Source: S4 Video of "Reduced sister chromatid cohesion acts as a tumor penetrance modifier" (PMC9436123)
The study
ESCO2 helps establish the cohesion that holds sister chromatids together after DNA replication. The authors use zebrafish and mice carrying one mutant copy of the gene, plus human tumour data, to ask whether partly reduced ESCO2 affects chromosome segregation and tumour formation.

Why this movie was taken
It belongs to a set of live recordings of single mitoses in wild-type and esco2 heterozygous embryos. This one is from the tail of a living, anaesthetised esco2 heterozygous (esco2 m/+) embryo at 24 hours post-fertilization. Injected mRNAs label DNA green (H2A.F/Z-EGFP) and cell membranes red (CaaX-mCherry). Single panel: a 3D projection of a confocal z-stack (60x objective), cropped around a division, on a black background. Stacks were taken every 2 min during a 2 h session; no clock is printed. The printed calibration is 0.21 µm per pixel in x and y, with 2 µm z-steps (the caption says 3 µm); the printed 211 µm width may refer to the uncropped field.

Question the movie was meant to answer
How does the chromatin behave during mitosis in this embryo, and what cells result?

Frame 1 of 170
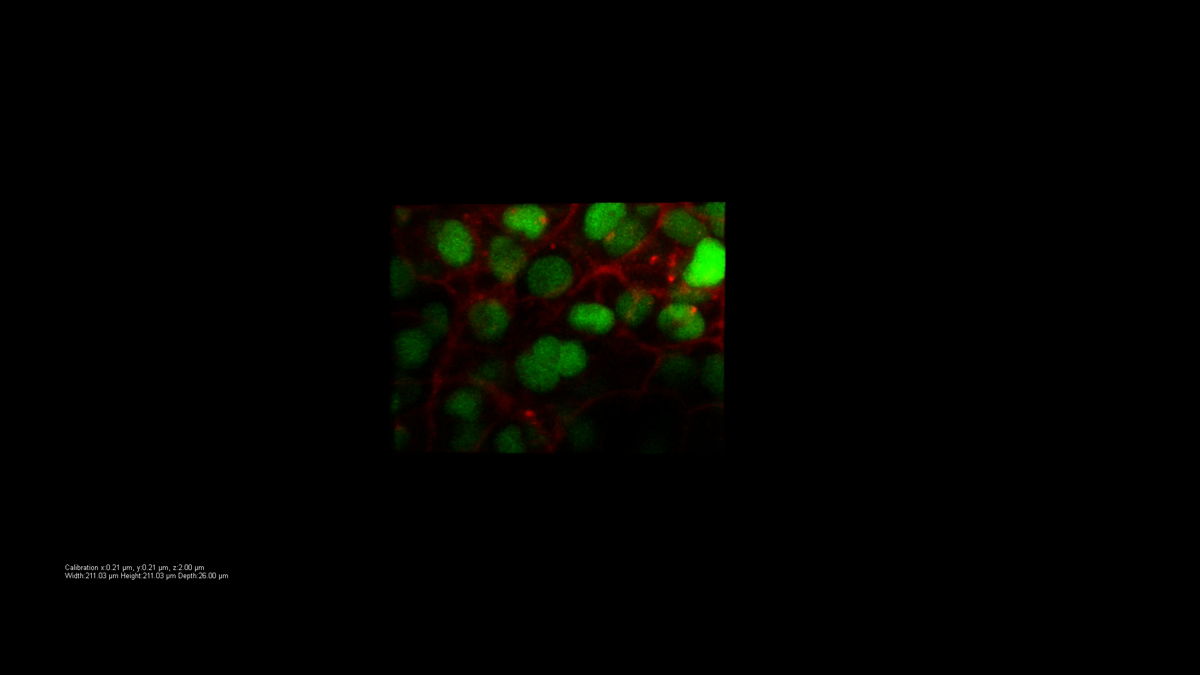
The tail of this 24-hour embryo is still growing, and its cells must copy their chromosomes and share them equally at each division. H2A.F/Z-EGFP enters chromatin, and CaaX-mCherry, anchored by its lipid tail, outlines the plasma membranes. From other work, ESCO2 acetylates the cohesin subunit SMC3 during S phase, locking cohesin around sister chromatids. That hold lets sisters attach to opposite spindle poles and resist tension until separase cuts cohesin at anaphase. These cells carry one mutant esco2 copy, so the movie asks whether the remaining copy supports clean alignment, separation and daughter formation.

For now, the clearly resolved cells look to be in interphase: their histone signal fills smooth, round to oval nuclei, with no metaphase plate or separating chromatid sets. Near the centre, three rounded chromatin lobes touch, together covering about twice the area of well-resolved neighbouring nuclei. One lobe is brighter than the other two and meets them at a sharp edge. They could be one lobed nucleus, two or three nuclei sharing one cell, or separate neighbours overlapping in projection; no membrane visible here settles it. The much brighter nucleus at the tissue edge may have inherited more injected mRNA or hold denser chromatin, but its smooth outline does not establish mitosis. Membranes are patchy, so many cell borders are uncertain; the bright CaaX spots are probably endocytic vesicles or membrane folds.

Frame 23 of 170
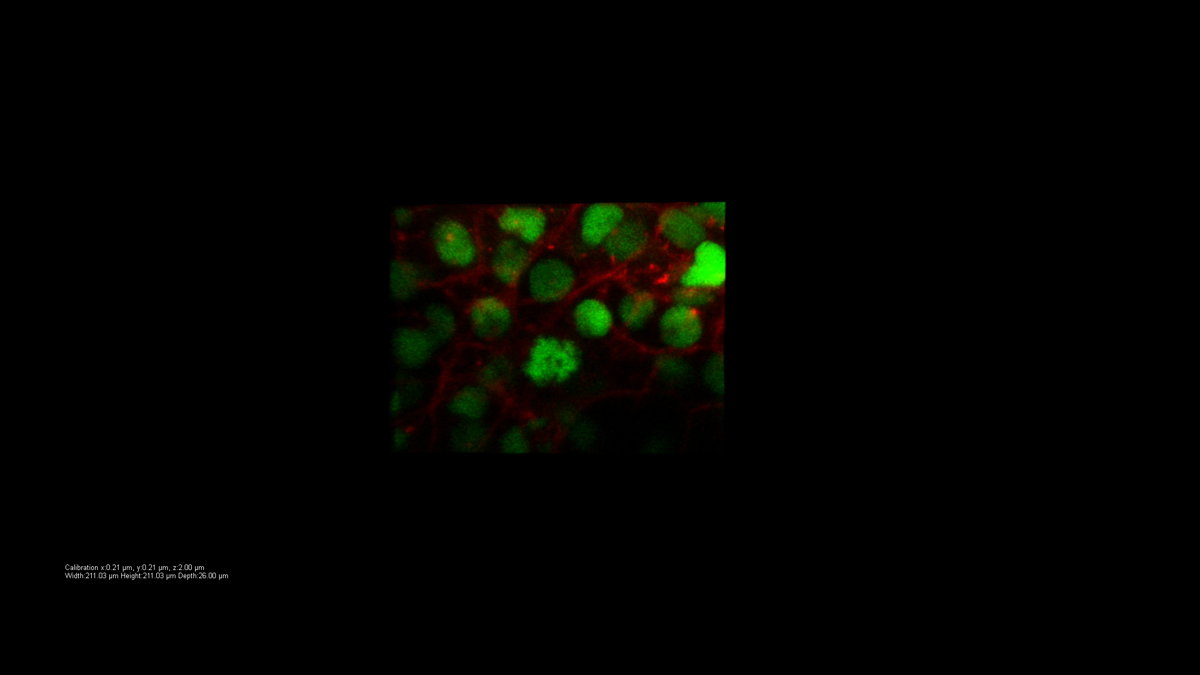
The lobed cell near the centre has entered mitosis, packing its long interphase chromatin into compact chromosomes that a spindle can move. Its H2A.F/Z signal first turned grainy while the outline held, then broke into bright, knobbly clumps between one stack and the next. It now forms a smaller, jagged rosette with a dark gap inside. Probably CDK1-cyclin B has activated condensin and the nuclear envelope has broken down, though neither is labelled. The ragged edge and dark gap suggest prometaphase: in other cells, chromosomes often ring the young spindle before they align.

All the lobes condensed in step and ended in one mass, so they most likely shared one cytoplasm rather than belonging to separate neighbours. Clefts between the lobes were still visible as the clumps first formed, so this could be a single lobed nucleus or several nuclei in one cell. The second would point to an earlier failed division, with doubled chromosomes and centrosomes. The smooth contours of nearby nuclei show that they remain uncondensed; the oval one beside the mitotic cell looks rounder, perhaps because it turned. Partly reduced ESCO2 has not visibly blocked condensation here, but sister cohesion cannot be resolved, and its test comes at alignment and separation.

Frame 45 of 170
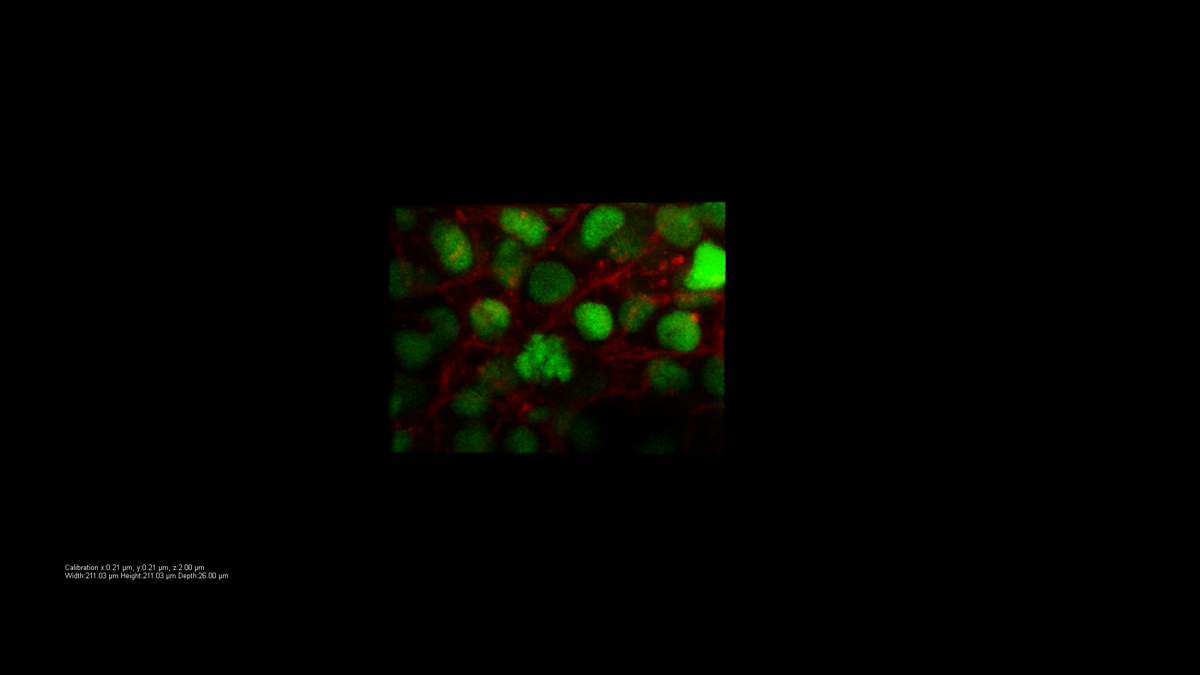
The cell is still in prometaphase: its chromosomes keep rearranging but have not settled into a plate. The H2A.F/Z mass lost its dark gap, stretched sideways with a frayed fringe on the side toward the bright oval neighbour, then drew back into thick lobes separated by clefts. Microtubules are probably catching, releasing and pulling kinetochores, while continued condensation thickens the chromosomes, though no spindle marker confirms this.

No separated chromatid sets have appeared, so anaphase has not visibly begun. In other cells, the spindle checkpoint restrains separase until kinetochores attach, and zebrafish cells lacking Esco2 altogether scatter their chromosomes and average 80 min in mitosis [PMC4527282]. Nothing here shows such a delay yet. The chromatin broke into clumps only six stacks ago, about 12 min if each is 2 min apart, and the wild-type cell recorded for this study also had no plate at that stage. What stands out is the lobed shape, which could be a plate tilted toward the viewer or chromosomes gathered along more than one axis. Neighbouring nuclei stay smooth and in interphase, so the reshaping belongs to this cell's mitosis rather than to tissue movement.

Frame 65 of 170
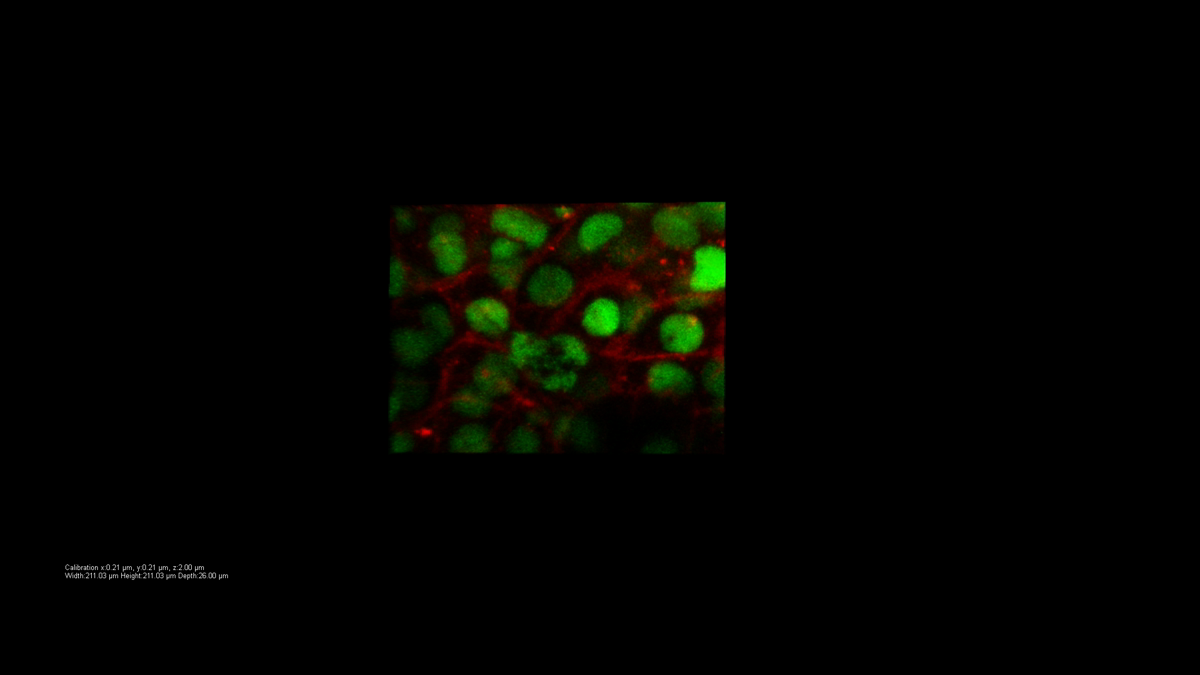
The cell has entered anaphase, but it is dividing its chromosomes three ways. The H2A.F/Z mass first spread into a three-armed star, with a little chromatin standing apart from the body of the star on the side of the left-hand neighbour. It then broke, within one stack, into three unequal-looking sets, each moving into a gap between the former arms. That geometry suggests three plates meeting at the centre of a multipolar spindle, though its poles are unlabelled. A tilted bipolar plate now looks unlikely, and the earlier lobes were probably this arrangement forming. The set beside the left-hand neighbour holds the most signal, nearly half, and the lowest set the least, about a fifth.

Faint, clumpy chromatin remains between the sets, probably lagging chromosomes or bridges, so aneuploidy is likely. The extra pole could come from surplus centrosomes after an earlier failed division, which would fit the oversized, lobed starting nucleus. In human cells held in mitosis, uneven cohesion loss also splits spindle poles, but only an hour or more after chromosomes scatter [PMC3149067]. This cell reached anaphase about 11 stacks after its chromatin broke up, some 22 min at 2 min each; the wild-type cell recorded for this study took about 13. No long arrest preceded the split, which favours poles that were already extra, though reduced ESCO2 could have contributed in an earlier division. No CaaX-marked furrow separates the sets yet.

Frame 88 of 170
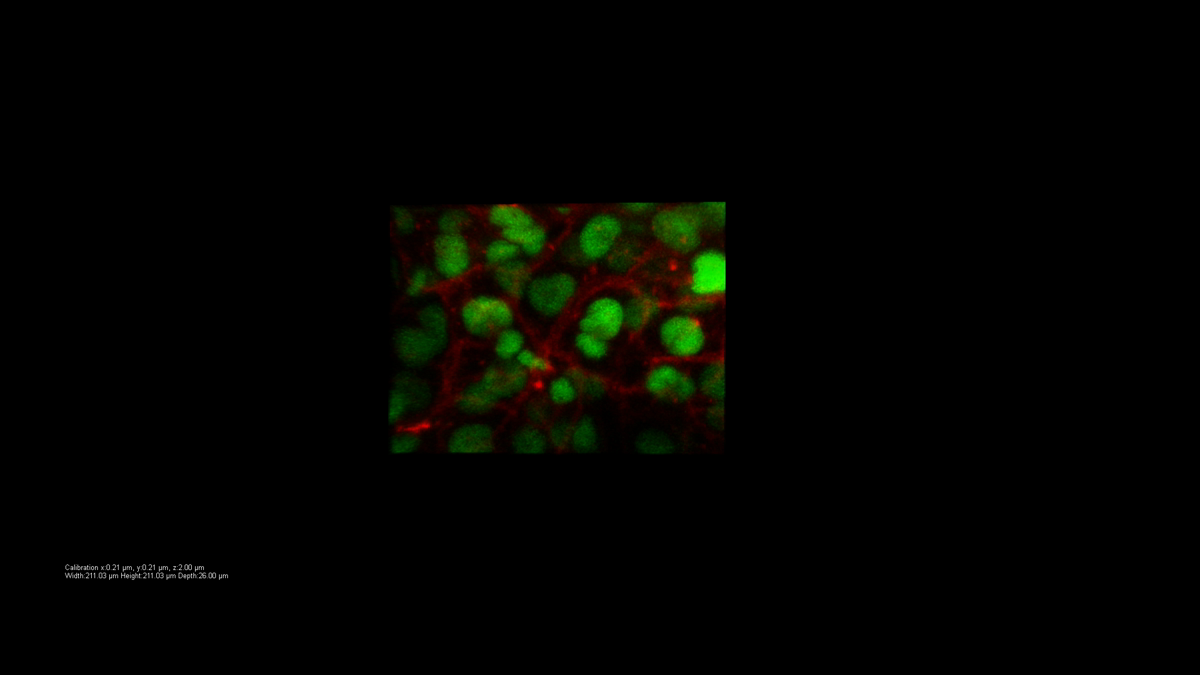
The cell has separated its chromosomes and is now in telophase with four chromatin masses. As the sets moved outward, the largest, beside the left-hand neighbour, came apart in two: an outer plate-like set and an inner fourth mass nearer the division's centre. The other sets also compacted, then slowly became rounder and smoother, as expected when chromosomes decondense and nuclear envelopes re-form, though no envelope is labelled. The fourth mass is not trivial: its H2A.F/Z signal was about equal to that of the lowest set when it first stood apart. It briefly looked like an incomplete ring and is now stretched toward the division's centre. It could be a set from a fourth pole, seen end-on, or a large group of chromosomes left behind.

CaaX membrane has gathered into a hub beside the fourth mass, with strands running out between the left and right sets and between the right and lowest sets. Furrows are probably meeting there, with the stretched chromatin perhaps caught in them, but projection leaves the number of daughter cells unresolved. The compact CaaX spot near the hub was already beside this cell in prometaphase, so it is not a midbody made by this division. The unequal masses strengthen the case for aneuploid daughters. They also show that the cell left mitosis despite its abnormal geometry; multipolar spindles can satisfy the checkpoint in other cells.

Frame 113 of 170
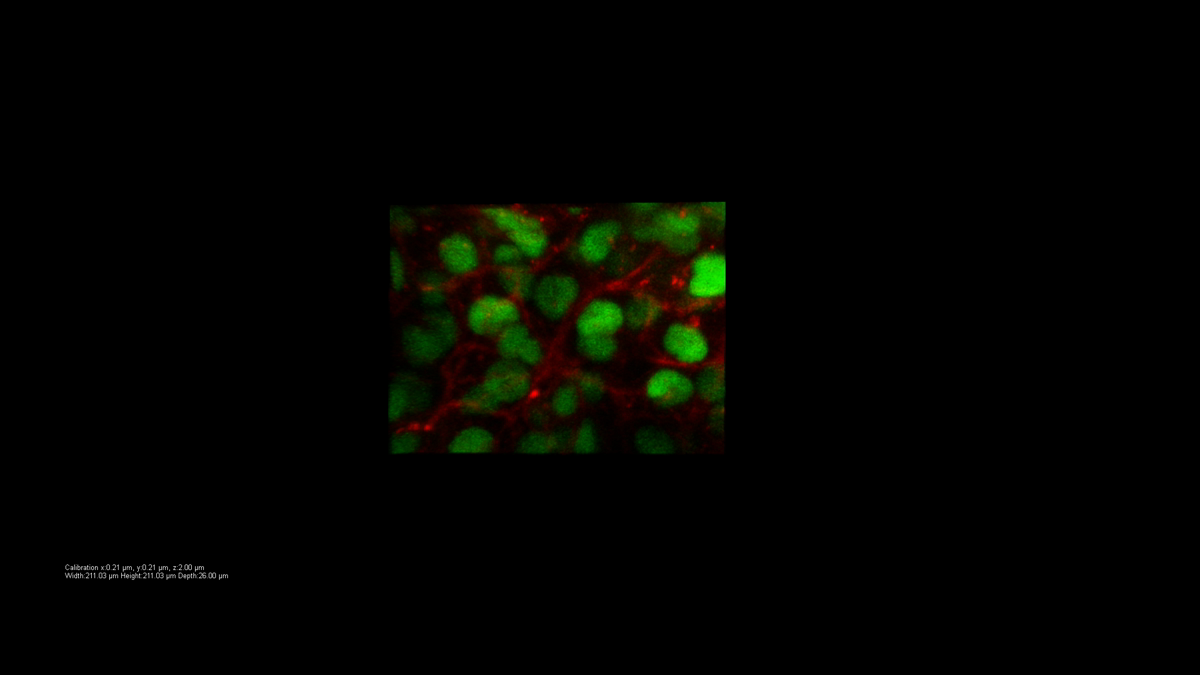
The cell is rebuilding interphase nuclei, and the fourth chromatin mass has returned to the set it came away from. It first drew into a pointed tail aimed at the CaaX-rich junction, as chromatin held by a closing furrow might, then pulled free and settled against the set beside the left-hand neighbour. The two have since stayed together as a lobed nucleus. The return does not rule out a fourth pole: two sets that end up in one daughter, with no furrow between them, would look the same as a large group of lagging chromosomes. Whether one envelope encloses both lobes, or two nuclei are pressed together, cannot be resolved.

The H2A.F/Z signal in all three sets has dimmed and smoothed, and the two larger nuclei have swollen, consistent with decondensation and nuclear import. The bright interphase neighbour now partly overlaps the right-hand daughter nucleus. The lowest nucleus stays small, fitting the smaller share it received at anaphase. A broad CaaX band now separates the lobed nucleus from the other two, and a thinner strand runs from the junction between the lowest and right-hand nuclei. Three unequal daughters now seem most likely, though their borders remain incomplete. The compact CaaX spot that predates anaphase persists near the junction; a vesicle cluster, a membrane fold or an old midbody remnant would fit.

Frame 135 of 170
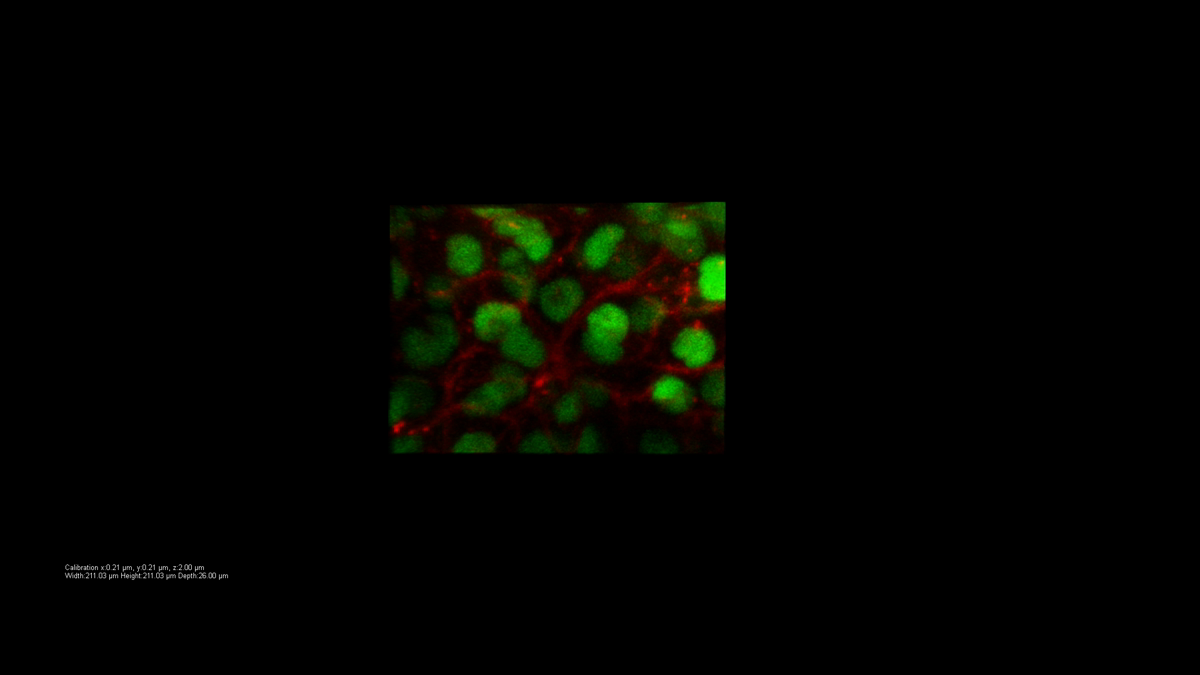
The daughters are settling into interphase, and the returned chromatin is becoming part of one nucleus's outline. The cleft in the lobed nucleus beside the left-hand neighbour gradually became shallower as the nucleus swelled, leaving a nearly continuous oval of even H2A.F/Z signal. This favours both lobes sharing one envelope, expanding as import proceeds, over two nuclei pressed together. Rotation in projection could also hide a cleft.

The lowest nucleus remains the smallest and dim, so its difference is not just slow expansion and probably reflects a smaller chromosome share, though histone brightness and depth prevent a chromosome count. No daughter nucleus has rejoined another.

The CaaX band still lies between the lobed nucleus and its sisters, so these cells have not visibly merged again. The compact CaaX spot shifted slowly along the border toward the lobed nucleus; it dimmed somewhat and has small satellites beside it, but its main body persists. Moving membrane vesicles or a remnant could look like this. Beneath the junction, a small, dim nucleus that has been visible since before anaphase is fading and may be edging toward the junction, which probably means that a neighbouring cell is shifting in depth.

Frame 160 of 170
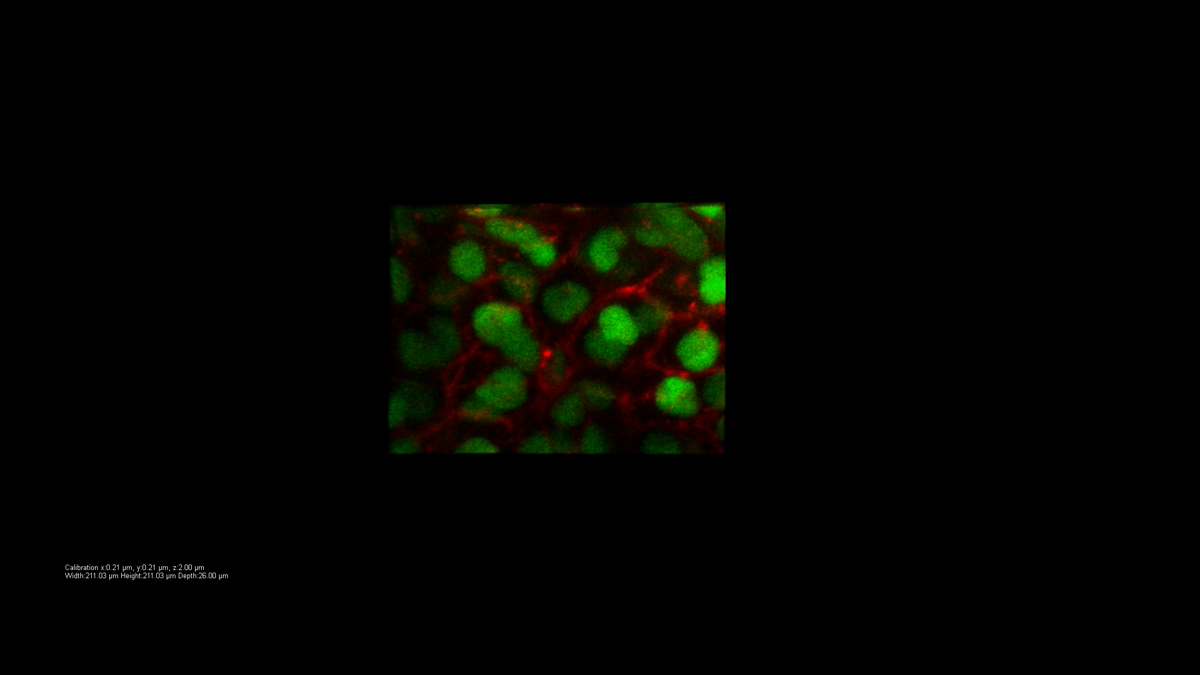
The daughters remain in interphase. The oval, formerly lobed nucleus shows no renewed cleft, though its neighbour partly overlaps it. The right-hand daughter is now a large, smooth, dim nucleus, partly covered by the bright interphase neighbour, which slid further across it and meets it at a sharp border. That edge marks two nuclei at different depths, not a new division or fusion. The lowest nucleus has spread slightly but stays small and dim, still consistent with a smaller chromosome share.

The compact CaaX spot travelled further along the membrane toward the oval nucleus and brightened again. Because it existed before this cell divided, its path follows the daughters' shared border without showing abscission.

Beside the spot, a small, faint H2A.F/Z body has become clearer, partly wrapped by CaaX membrane. It could be a micronucleus, but a deeper neighbour is more likely: a very faint trail of signal connects it with the small, dim nucleus that lay beneath the junction from before anaphase and had been fading there. The signal is close to background midway, so the link is probable rather than certain. No chromatin was seen leaving the daughters to form it.

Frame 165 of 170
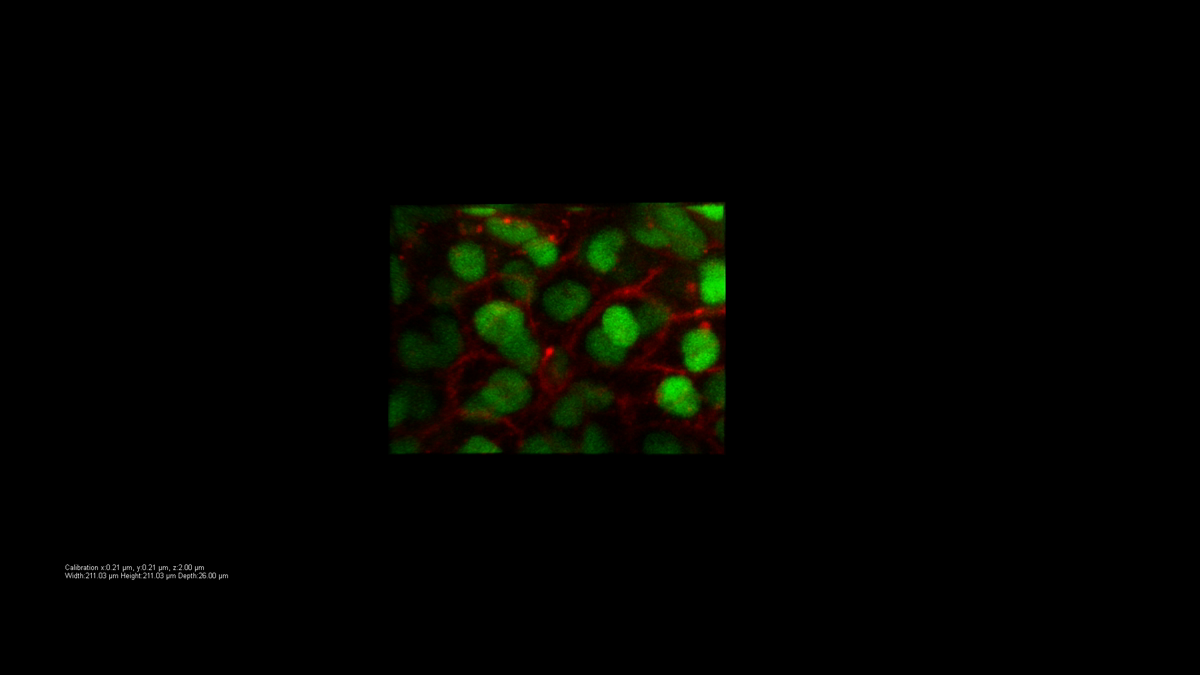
The daughters stay in interphase with little visible change, as expected over a single new stack: their H2A.F/Z signal remains smooth, no nucleus recondenses or fuses, and the lowest is still small and dim. The unequal sharing of chromatin has therefore outlasted mitosis, and none of the daughters has visibly died or been pushed out of the tissue so far.

The faint H2A.F/Z body has also persisted and is slightly brighter, so it is not momentary noise. CaaX membrane now cups it more continuously, with the compact spot at the upper end of that cup. CaaX mainly marks plasma membrane, so this wrapping weakens the micronucleus idea, because a micronucleus would normally lie free in a daughter's cytoplasm. The nucleus of a small or deeper cell squeezing between the daughters fits better, and agrees with the dim nucleus seen beneath the junction earlier, although projection could lay a separate membrane across the body. The compact spot stays on that border; a vesicle cluster, a membrane fold or an older remnant would all fit.

